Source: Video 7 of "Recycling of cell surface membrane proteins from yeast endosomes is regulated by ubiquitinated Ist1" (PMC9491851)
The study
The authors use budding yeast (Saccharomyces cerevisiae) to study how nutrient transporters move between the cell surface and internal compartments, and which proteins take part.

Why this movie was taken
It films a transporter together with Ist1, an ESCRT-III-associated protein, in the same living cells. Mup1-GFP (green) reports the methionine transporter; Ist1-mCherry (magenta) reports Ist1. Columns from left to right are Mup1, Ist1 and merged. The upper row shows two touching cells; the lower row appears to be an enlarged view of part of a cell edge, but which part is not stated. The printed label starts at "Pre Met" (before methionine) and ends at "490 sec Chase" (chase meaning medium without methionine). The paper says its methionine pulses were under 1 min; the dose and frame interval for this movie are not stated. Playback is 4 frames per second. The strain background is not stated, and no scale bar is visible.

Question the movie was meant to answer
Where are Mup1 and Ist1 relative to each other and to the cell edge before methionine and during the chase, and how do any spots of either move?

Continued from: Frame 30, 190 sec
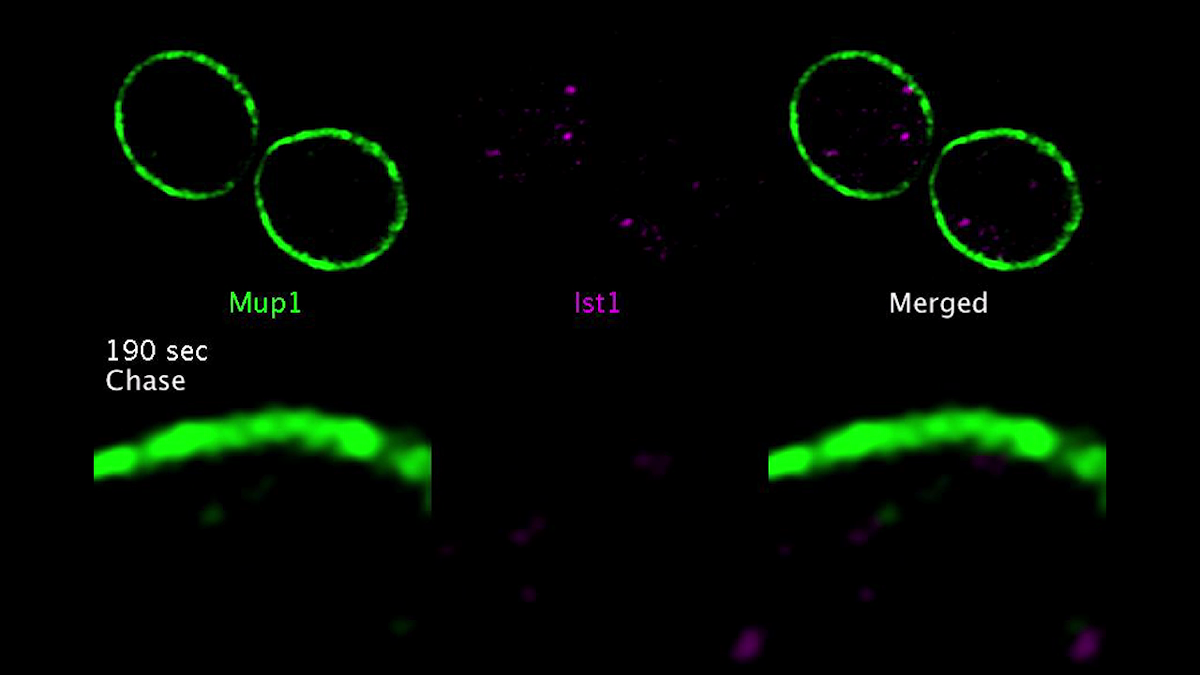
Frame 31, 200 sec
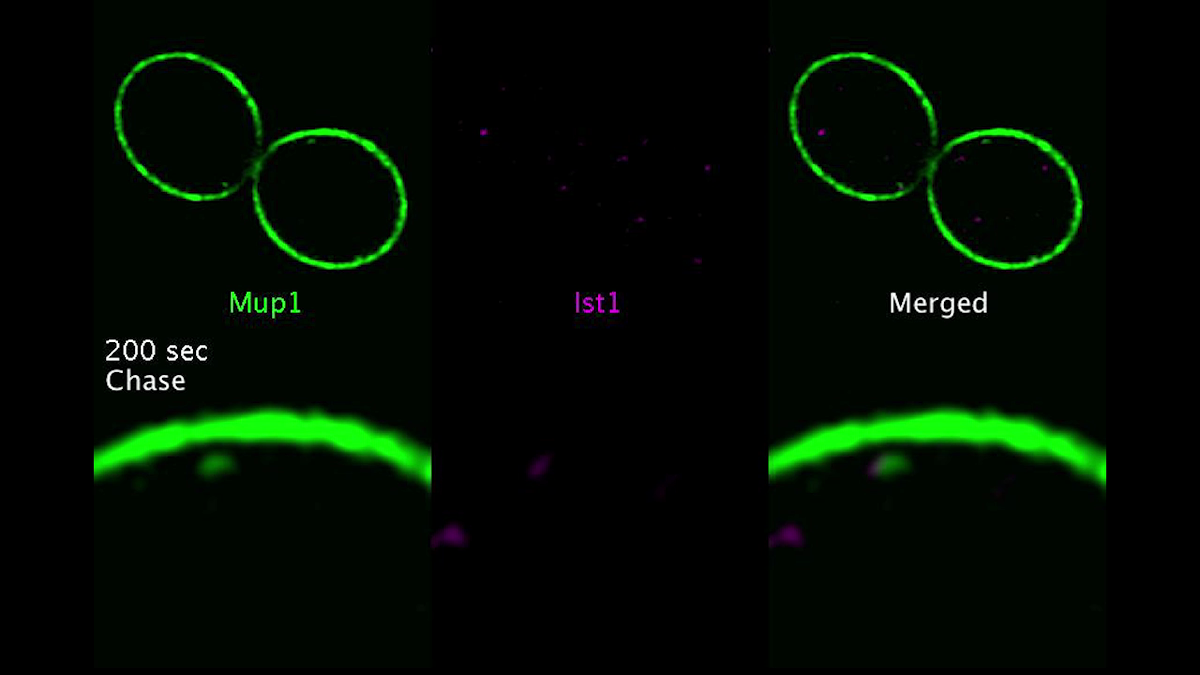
Mup1 is again sitting on Ist1-bearing endosomes close to the plasma membrane, but focus has been restored between these two views, so they need not be the endosomes seen ten seconds ago. Both rims are smooth, and the neighbour's outline is back to its size at the start of the chase.

Beneath the enlarged membrane, a Mup1 spot lies at nearly the same place along the cortex as the faint spot at 190 seconds, but is brighter and about half as far from the rim, with weak Ist1 overlapping just one side. An endosome carried outward would look like this, as at 100–110 seconds, but that earlier approach crossed no sudden change of plane, whereas this one did. Movement to the surface therefore cannot be inferred here. A thin gap from the rim means the spot has not visibly fused.

Two other sites show Mup1 overlapping Ist1 at or beside the rim: opposite the contact in this cell, and near the contact in the neighbour, where Ist1 is weak. Other Ist1 spots lack detectable Mup1, including one deeper in the enlarged view. The Ist1 clusters of ten seconds ago have gone, probably because they lie outside the restored plane.

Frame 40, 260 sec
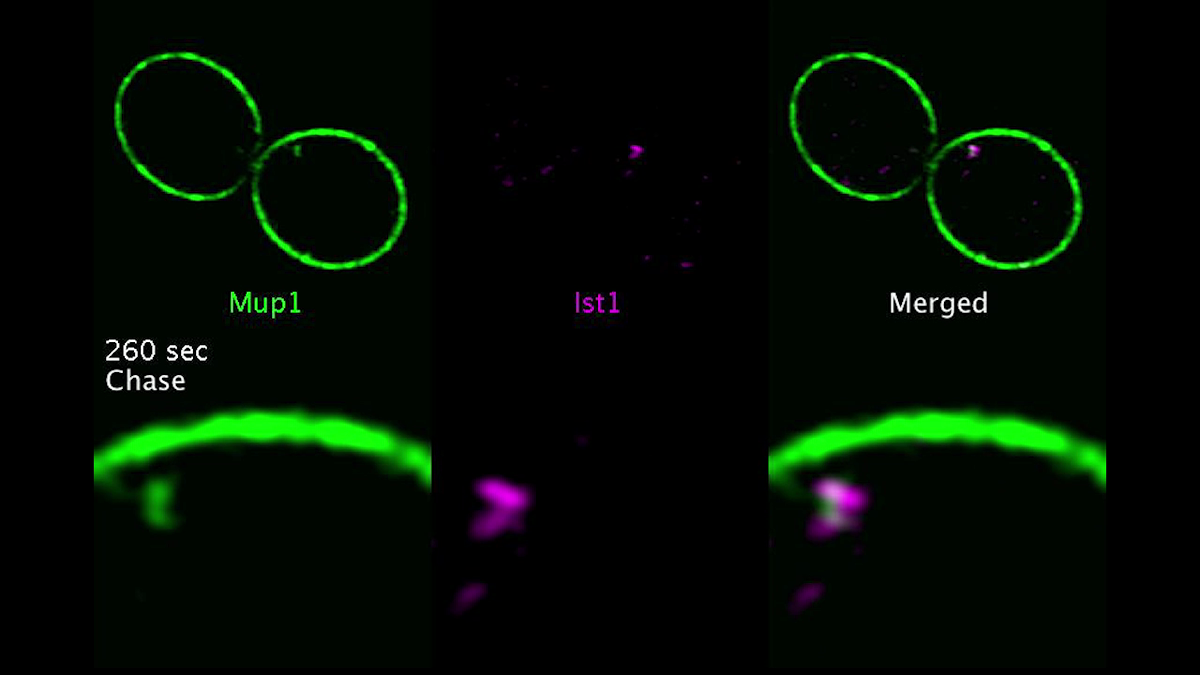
Internalised Mup1 is still passing through Ist1-bearing endosomes more than four minutes into the chase, and with the focus now steady, these comings and goings are harder to blame on the plane. The Mup1 spot close to the enlarged membrane at 200 seconds is gone by 210. At 220 an Ist1 spot occupies nearly the same site without Mup1, as expected if cargo left for the surface while Ist1 stayed on the endosome, although a different endosome could have arrived.

On the side away from the contact, a Mup1 spot with weak Ist1 sits deep in the cytoplasm at 210 and 220 seconds. At 230 a much brighter pair lies just under the rim there, with Mup1 on its membrane-facing side, and by 240 it is gone. If this is one endosome, it moved outward by about a quarter of the cell's width in ten seconds, but delivery is not seen.

Nearer the contact, Mup1 appears at 240 seconds as an elongated structure overlapping bright Ist1. By 250 only faint spots surround a mostly cargo-poor Ist1 body, and at 260 an elongated Mup1 structure lies across a forked Ist1 cluster, below the rim. The partial overlap could mean tubules or subdomains of a sorting endosome, clustered endosomes, or movement between exposures.

The neighbour carries Mup1 near Ist1 at 220 seconds but little by 260. Neither surface pool has visibly changed.

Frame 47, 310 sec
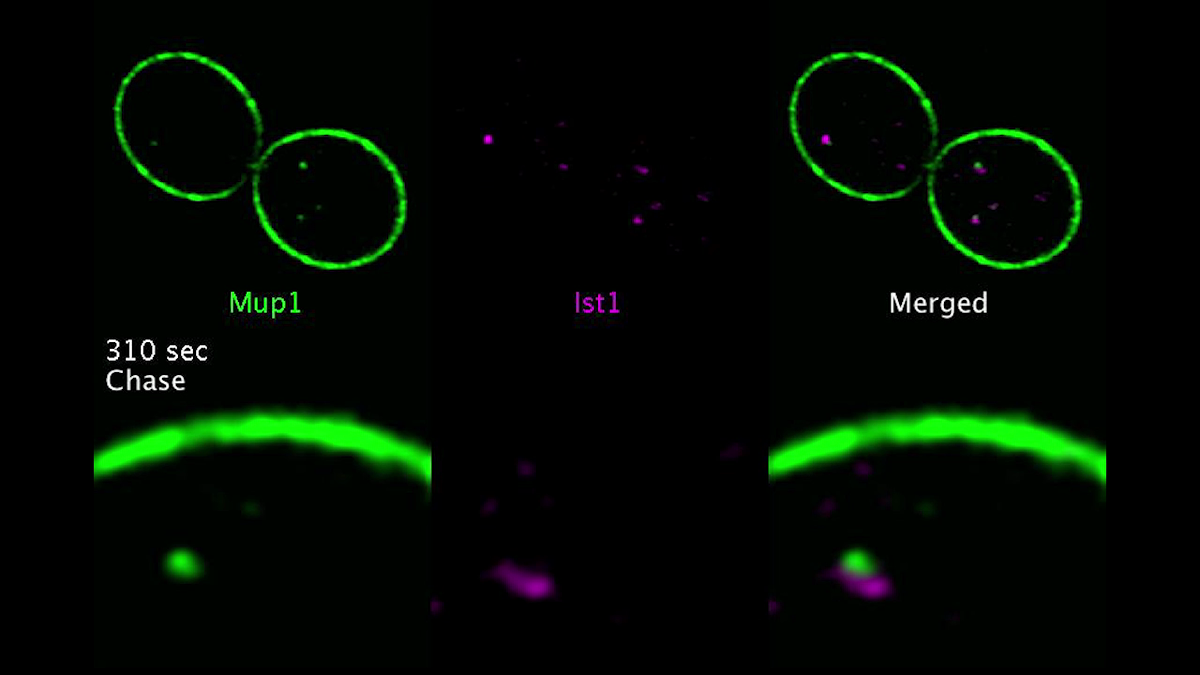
By 300–310 seconds the enlarged cell holds two to three times more internal Mup1 than was typical in the preceding hundred seconds, and much of it now sits deeper, with Ist1. Focus has stayed steady, so this is probably continued uptake, or cargo gathering into fewer, larger endosomes.

The elongated Mup1 structure at 260 seconds is replaced at 270 by a compact spot just under the rim, with dimmer Ist1 overlapping one side. It could have moved outward, but it lies at the same cortical site as the spot at 200 seconds, so an endosome that repeatedly visits or stays near this site is also possible. By 280 it is gone, and a nearby Ist1 body, slightly deeper and farther along the cortex, has no clear Mup1. That fits delivery without showing it.

At 300 seconds a bright Mup1 spot deeper in the cytoplasm overlaps bright Ist1. At 310 a similar pair, with Ist1 on its inward side, lies about a seventh of the cell's width closer to the magnified edge. Much of that shift runs parallel to the membrane beside the contact, so it is only slightly nearer its closest stretch of surface. Two deeper Mup1 spots also lie by Ist1.

The neighbour has two Mup1 spots near its membrane at 270 seconds, close to Ist1, but only faint internal Mup1 at 310. The surface pools look unchanged.

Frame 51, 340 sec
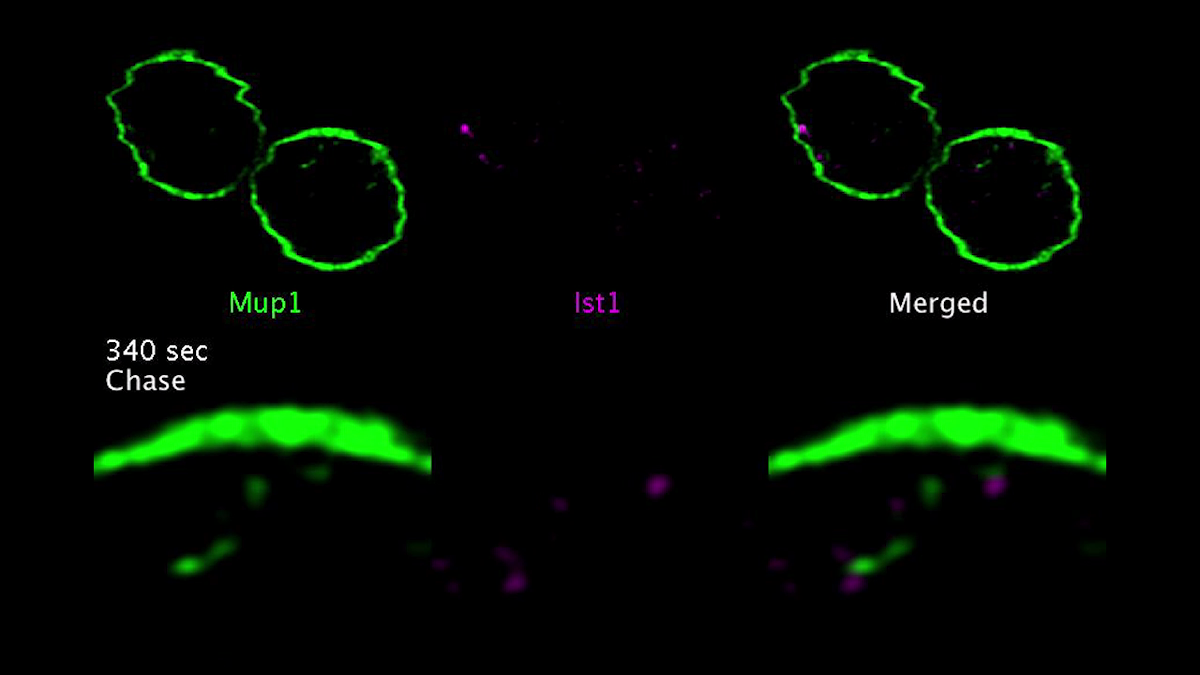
A Mup1-carrying endosome holds its cargo beneath the enlarged membrane instead of delivering it promptly. The pair that seemed to be moving outward at 310 seconds goes no farther. At 320 seconds its Mup1 overlaps a much brighter, compact Ist1 body, and by 330 both lie slightly deeper, with dimmer Mup1 toward one side. Ist1 may be gathering on this endosome, though better focus would also brighten it. The outward step at 300–310 seconds therefore need not have been a run to the surface.

Smaller Mup1 structures lie closer to the membrane. At 330 seconds one without detectable Ist1 touches the rim, while a deeper one partly overlaps Ist1. Either could be an incoming endocytic carrier or an outgoing recycling carrier.

At 340 seconds an elongated Mup1 structure lies near the endosome's site, with only dim Ist1 fragments beside it. That could be tubulation or break-up, but both cell outlines are jagged, probably from movement during scanning, so neither that shape nor the thicker-looking rim is reliable. The neighbour has bright Ist1 with very little internal Mup1.

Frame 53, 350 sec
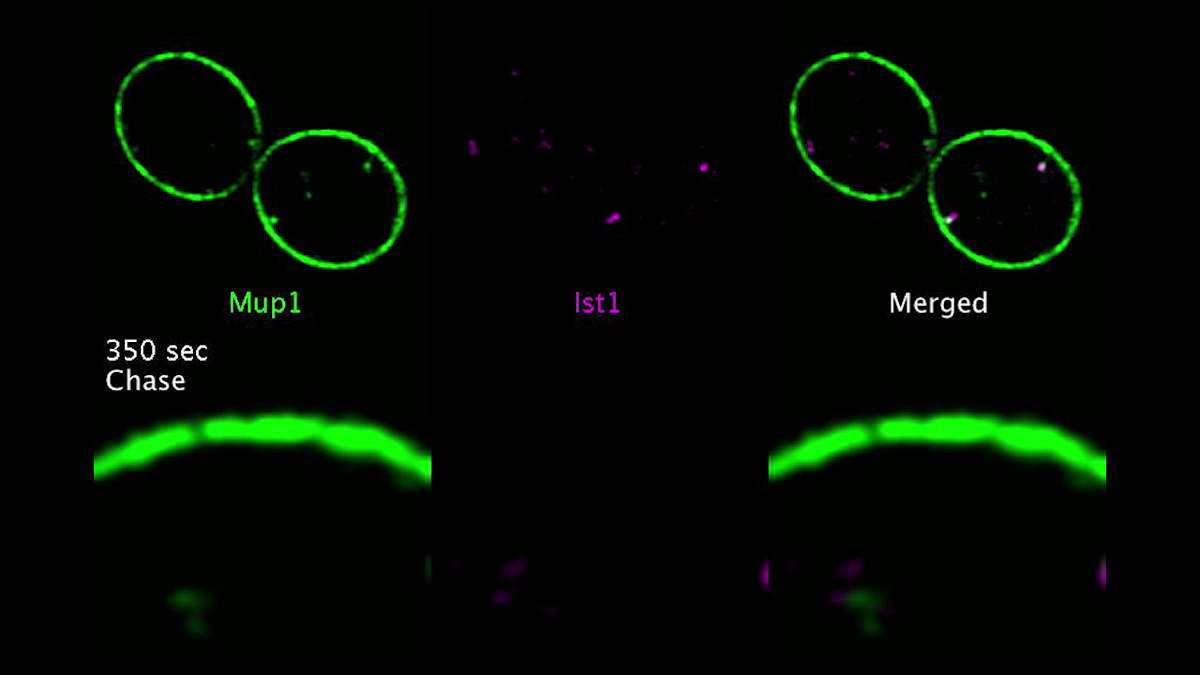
Mup1 still sits on Ist1-bearing endosomes near six minutes, and the strongest pairings have appeared outside most of the magnified edge. In the enlarged cell, on the side away from the contact, a Mup1 spot just inside the membrane coincides with bright Ist1. On the opposite side, Mup1 touches the rim while its elongated Ist1 partner extends inward. That polarity fits cargo concentrated at an endosome's membrane-facing end, but the endosome could be docking, loading or merely passing.

Beneath the magnified membrane, the shallow Mup1 spots and nearby Ist1 have gone, as either delivery or movement out of focus would explain. The elongated Mup1 structure is replaced by a dimmer, more compact one slightly deeper, beside weak Ist1. Deeper still, a brighter Mup1 spot has no detectable Ist1, so some internal permease is on membranes with little or none of the protein. None of this supports tubulation toward the surface.

The neighbour has a faint Mup1 patch near Ist1 at the contact. Both rims are smooth and thin again, supporting scanning movement as the cause of their distortion at 340 seconds.

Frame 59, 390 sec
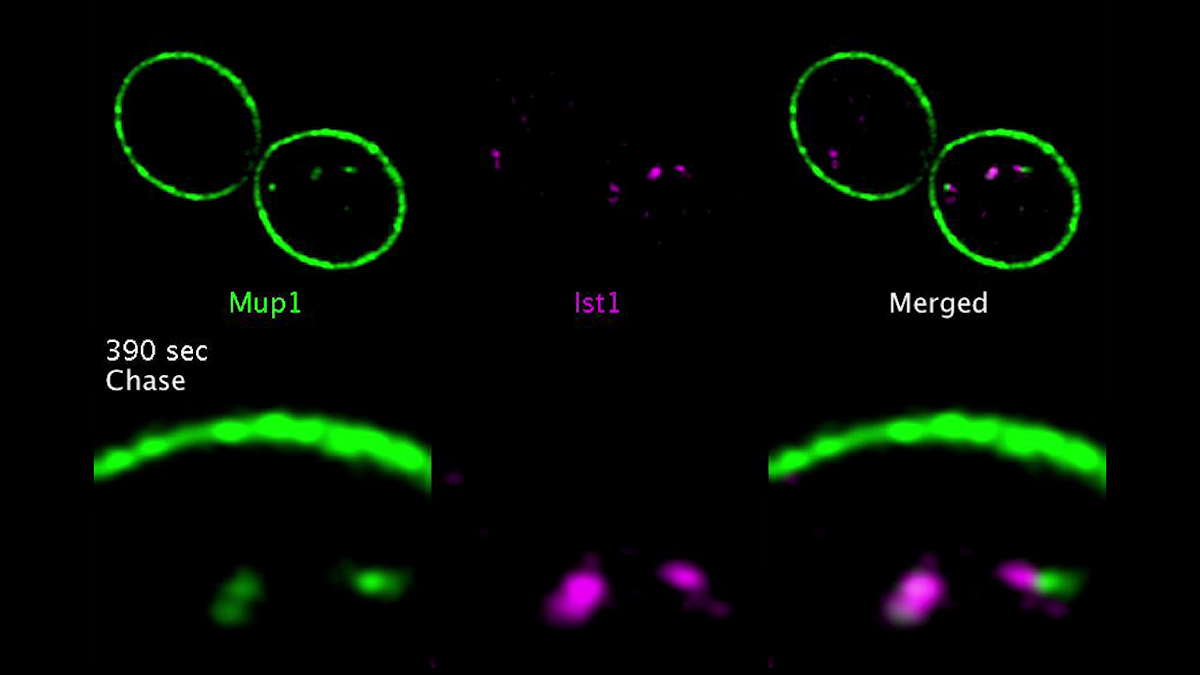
Mup1 is being held on Ist1-bearing endosomes rather than rapidly cleared, and the enlarged cell's internal pool is now about five times its level of two minutes earlier. At 360 seconds bright Mup1 and Ist1 sit where a Mup1 spot without detectable Ist1 lay at 350, while the dim, shallower pair has gone. Ist1 may have joined that Mup1 compartment, or another endosome may have replaced it. At 370 seconds its compact Mup1 sits on the outward side of Ist1. It dims by 380, and at 390 it is elongated and lies almost wholly within a larger Ist1 body. If these views show one endosome, it steps outward, inward and outward again, staying well below the rim. Mup1 dimming beside bright Ist1 does not establish cargo export.

A second Mup1 focus stays near Ist1 on the side away from the contact. It lies closer to the rim at 370 seconds and deeper again at 380, so an approach to the membrane need not end in delivery. At 390 a similar pair lies closer to the first, with Mup1 and Ist1 side by side. A third pair appears just inside the membrane near the contact at 360, 380 and, most brightly, 390 seconds.

The neighbour has one clear Mup1–Ist1 pair by the contact at 380 seconds, gone by 390. Its rim and the enlarged cell's look unchanged.

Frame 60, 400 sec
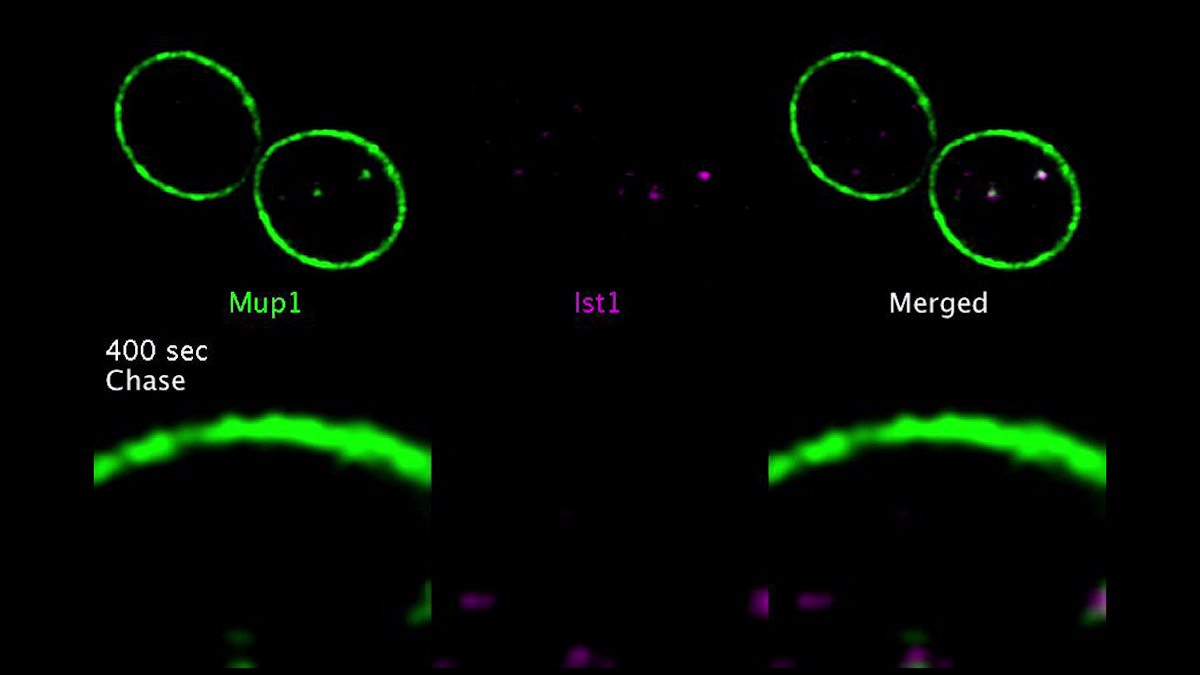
Mup1 stays on Ist1-bearing endosomes in the enlarged cell, and the most closely followed one has probably reversed: its outward shift by 390 seconds is followed by an inward one. That pair is replaced by a compact pair almost directly deeper, by about a seventh of the cell's width, with a faint Mup1 patch on its outward side. So that shift was not a run to the surface, and wandering on a cargo-holding endosome fits better.

The second pair appears to have moved away from the contact and slightly nearer the rim, and its Mup1 and Ist1, side by side at 390 seconds, now overlap strongly. Their separation therefore need not mean stable separate domains; movement between exposures is enough. It still lies clear of the membrane.

The Mup1 spot by the contact is lost, leaving faint Mup1 beside dim Ist1 slightly deeper; delivery, movement or focus could explain that. The neighbour has only dim Ist1 and almost no internal Mup1. Neither surface pool has visibly changed.

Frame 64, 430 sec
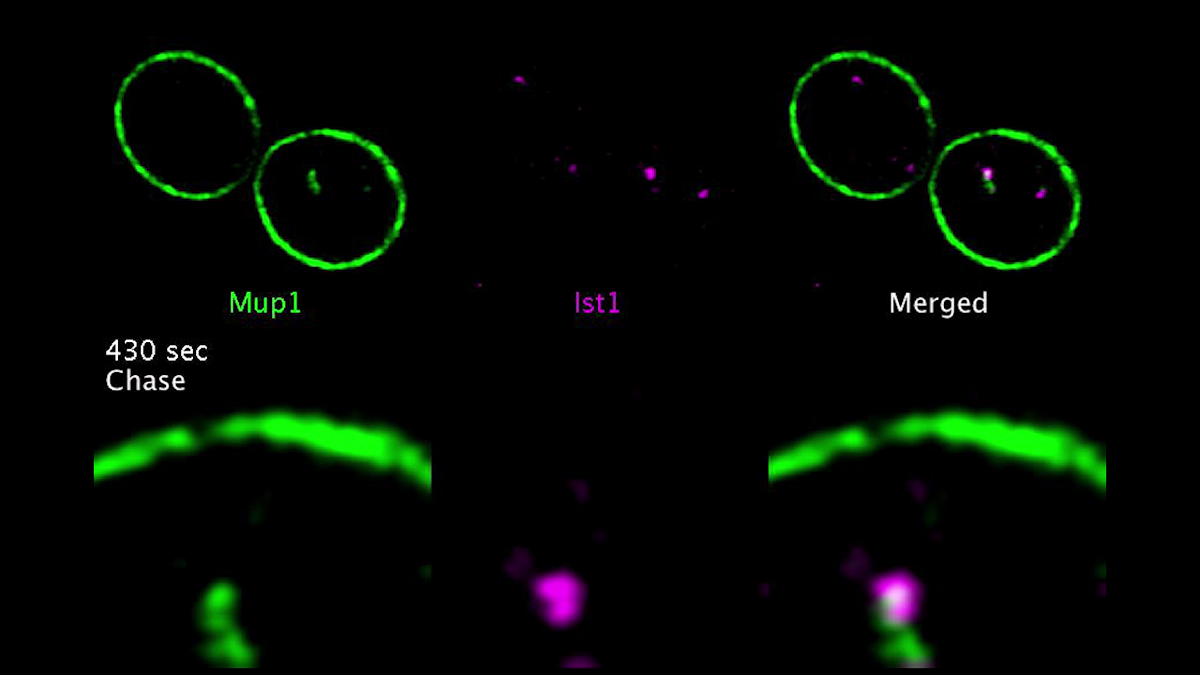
Two endosomal populations in the enlarged cell now behave differently: one holds Mup1 in an extended structure, while the other shows little Mup1 but keeps its Ist1. On the side away from the contact, Mup1 overlaps Ist1 strongly at 410 seconds, then is faint at 420 and 430 although Ist1 persists. If this is one endosome, that fits cargo leaving, but no carrier is seen reaching the rim, and a separate Ist1 endosome could have replaced it.

The deeper structure is two-lobed at 410 seconds, with Mup1 extending outward past compact Ist1. At 420 dimmer Mup1 touches a stretched, dumbbell-like Ist1 body, and by 430 brighter Mup1 forms a curved string about a seventh of the cell's width long, with Ist1 now on its outward end. This could be a tubule or clustered endosomes. The reversed order argues against Mup1 always occupying the membrane-facing side.

The neighbour's Ist1 carries no clear Mup1, and both surface pools look unchanged.

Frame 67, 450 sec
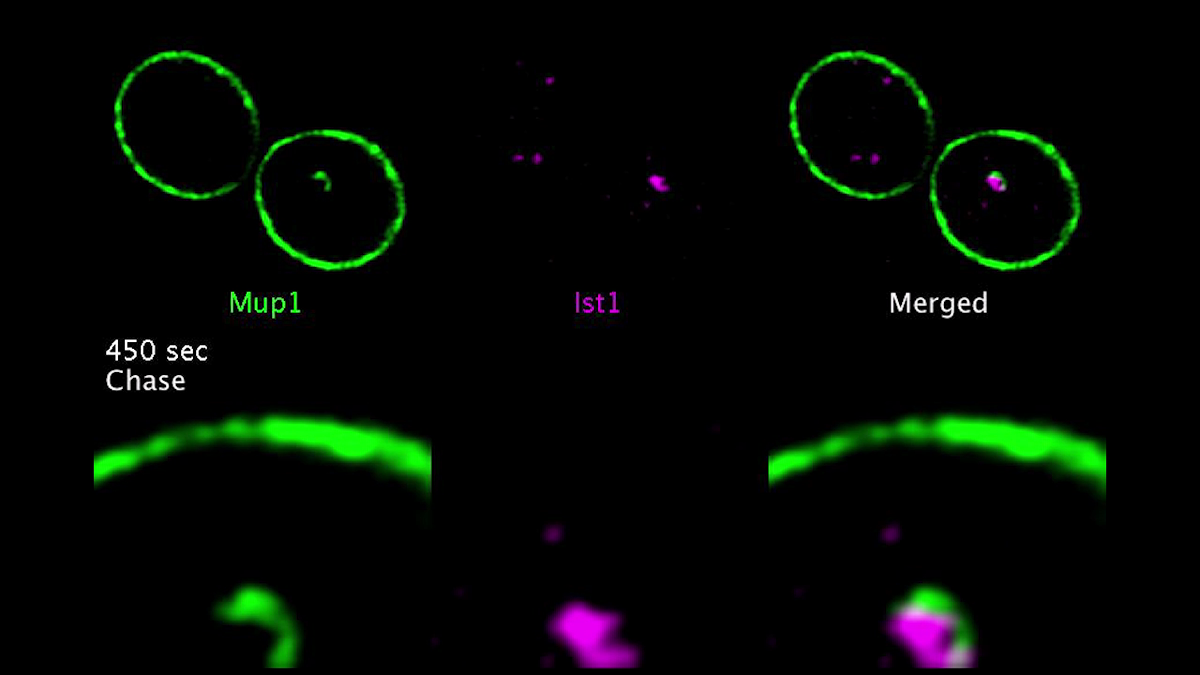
The enlarged cell's main endosome keeps its Mup1 while the cargo-bearing membrane changes shape. By 440 seconds the string seen at 430 has gathered into a compact Mup1 body that overlaps Ist1 strongly, with both proteins trailing a short tail inward. At 450 Mup1 forms a hook curving over the outward side of a bright, irregular Ist1 body and down the flank away from the contact, with overlap mainly where they meet. This could be a bent tubule or a cargo-rich part of an endosome's surface, though clustered endosomes moving between exposures could look similar. Mup1 lay inward of Ist1 at 430 and now lies mostly outward, so the arrangement is fluid or the structure has turned. It remains deep, with no carrier seen leaving for the rim.

The Ist1 spot on the side away from the contact, already poor in Mup1, fades to almost nothing, through dispersal or loss of focus. The neighbour has a few small Ist1 spots without internal Mup1, and both surface pools look unchanged.

